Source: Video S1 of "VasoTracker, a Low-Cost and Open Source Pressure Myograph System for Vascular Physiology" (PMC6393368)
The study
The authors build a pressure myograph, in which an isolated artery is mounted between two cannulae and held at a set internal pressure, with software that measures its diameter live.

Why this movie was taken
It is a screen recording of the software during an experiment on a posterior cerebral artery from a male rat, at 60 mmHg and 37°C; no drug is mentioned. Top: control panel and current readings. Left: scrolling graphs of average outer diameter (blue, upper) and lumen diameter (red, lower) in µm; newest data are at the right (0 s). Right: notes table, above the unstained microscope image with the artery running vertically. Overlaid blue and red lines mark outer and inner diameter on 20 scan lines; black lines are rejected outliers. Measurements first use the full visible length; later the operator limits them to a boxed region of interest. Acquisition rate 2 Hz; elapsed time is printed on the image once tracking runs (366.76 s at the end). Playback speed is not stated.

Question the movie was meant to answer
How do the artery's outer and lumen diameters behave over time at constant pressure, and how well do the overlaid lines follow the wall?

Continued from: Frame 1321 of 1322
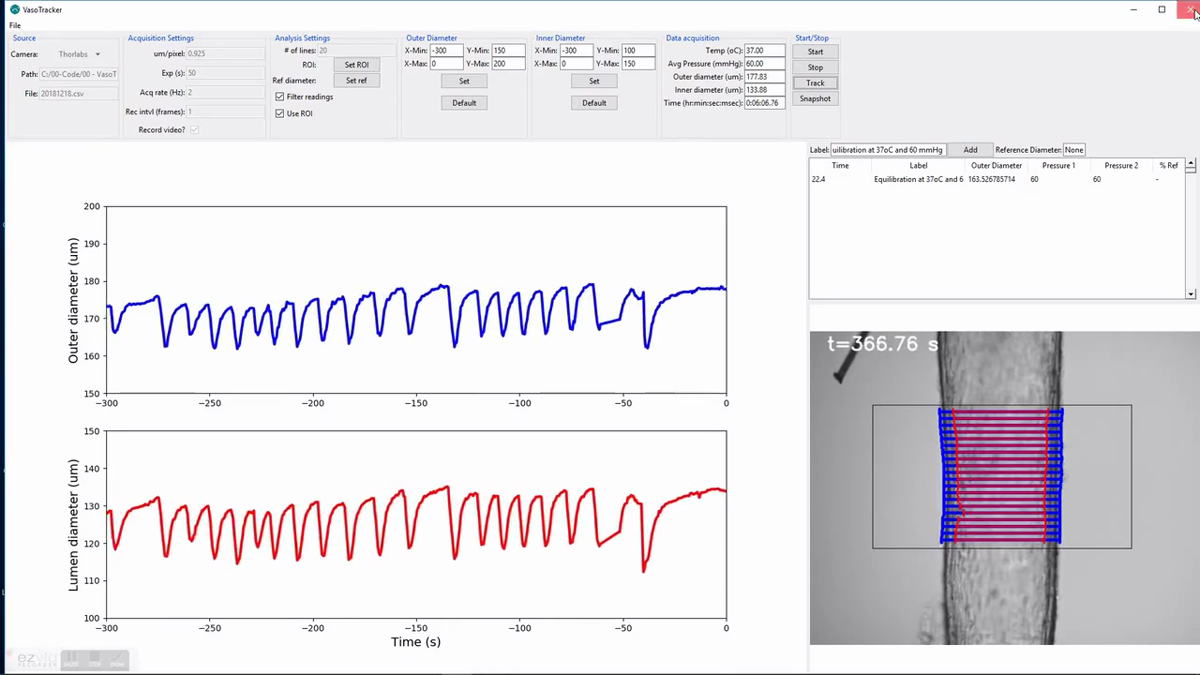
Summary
Smooth muscle in this pressurised cerebral artery works against 60 mmHg: when it shortens, both walls move inward, and when it relaxes, pressure stretches them open. Here it did so rhythmically (vasomotion). Lumen diameter swung between about 115–120 and 126–135 µm, with the outer diameter following. Early beats came 7–10 s apart, and later ones mostly 8–15 s. Contractions took about 2–4 s and relaxations longer, probably reflecting calcium entry or release, then its removal and myosin dephosphorylation. The cells paused for about 20 s after 71 s and delayed another beat until about 232 s. Both pauses ended in deep contractions, each followed by a shallower beat. Relaxed lumen rose from about 126 to 134–135 µm. Trough depth varied without a simple link to spacing: most beats reached 115–118 µm, but six in a row from 249 s stopped at 118–120 µm. Behaviour between 305.83 and 314.70 s is unrecorded. After a deep trough of about 115 µm near 328 s, the artery re-opened and stayed quiet until recording ended at 366.76 s, with the lumen at 133.88 µm.

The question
The movie answers this clearly for diameter and partly for tracking accuracy. At steady 60 mmHg the artery has no single resting diameter; both diameters swing together in irregular bouts with pauses (frames 472, 898, 1216) and end on a plateau (1321). The opening frames (1 to 7) share one still image, and the view is frozen again while the operator sets the box (from 1105), so those still views say nothing about the muscle. The straight segment before 314.70 s is missing data (1135).

The lines follow both edges through most contractions and relaxations, and outliers are rejected. They fail during defocus, when lumen reads 112.31 µm while outer diameter stays wide (1177); a real contraction follows (1216), its start hidden by the blur. Some outer ends sit slightly outside the wall, and a kink remains at the end (1321). Without independent edge measurements or a relaxed reference diameter, absolute accuracy and tone remain unknown.

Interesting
1. Relaxed calibre rises while the deepest troughs barely change. Baseline tone between bursts may be falling as the vessel equilibrates, without loss of peak contraction, although the run of shallow beats from 249 to 305 s shows that this peak is not reached every time. Confidence: moderate. Test: record longer, image muscle calcium, and finish in calcium-free solution to obtain the passive diameter.

2. The oscillator pauses, and the first beats after both the 71 s and 213 s troughs are deep, yet the beats after those are shallow, and across all recorded beats spacing does not predict trough depth. Calcium stores or ion channels may recover during long gaps and be partly spent by a strong beat. Confidence: low, from two pauses; the last had not ended. Test: relate beat interval to depth in many arteries, with membrane-potential and calcium recording, then block store refilling or voltage-gated calcium channels.

3. The visible segment beats with one rhythm but not one size. Before the box was drawn, the outer wall swung about 1.5 times as far near the wider end as near the other, and the wider end reached half-contraction about 0.2 s later. Cells are probably coupled, perhaps through gap junctions; current thinking is that store-driven calcium oscillations in single cells are synchronised by membrane ion channels (PMC10416909). Confidence: high for the shared rhythm and uneven swing, low for the small lag (shorter than the sampling interval) and for mechanism. Test: compare individual scan lines at higher frame rate, then repeat with gap-junction blockers or the endothelium removed.

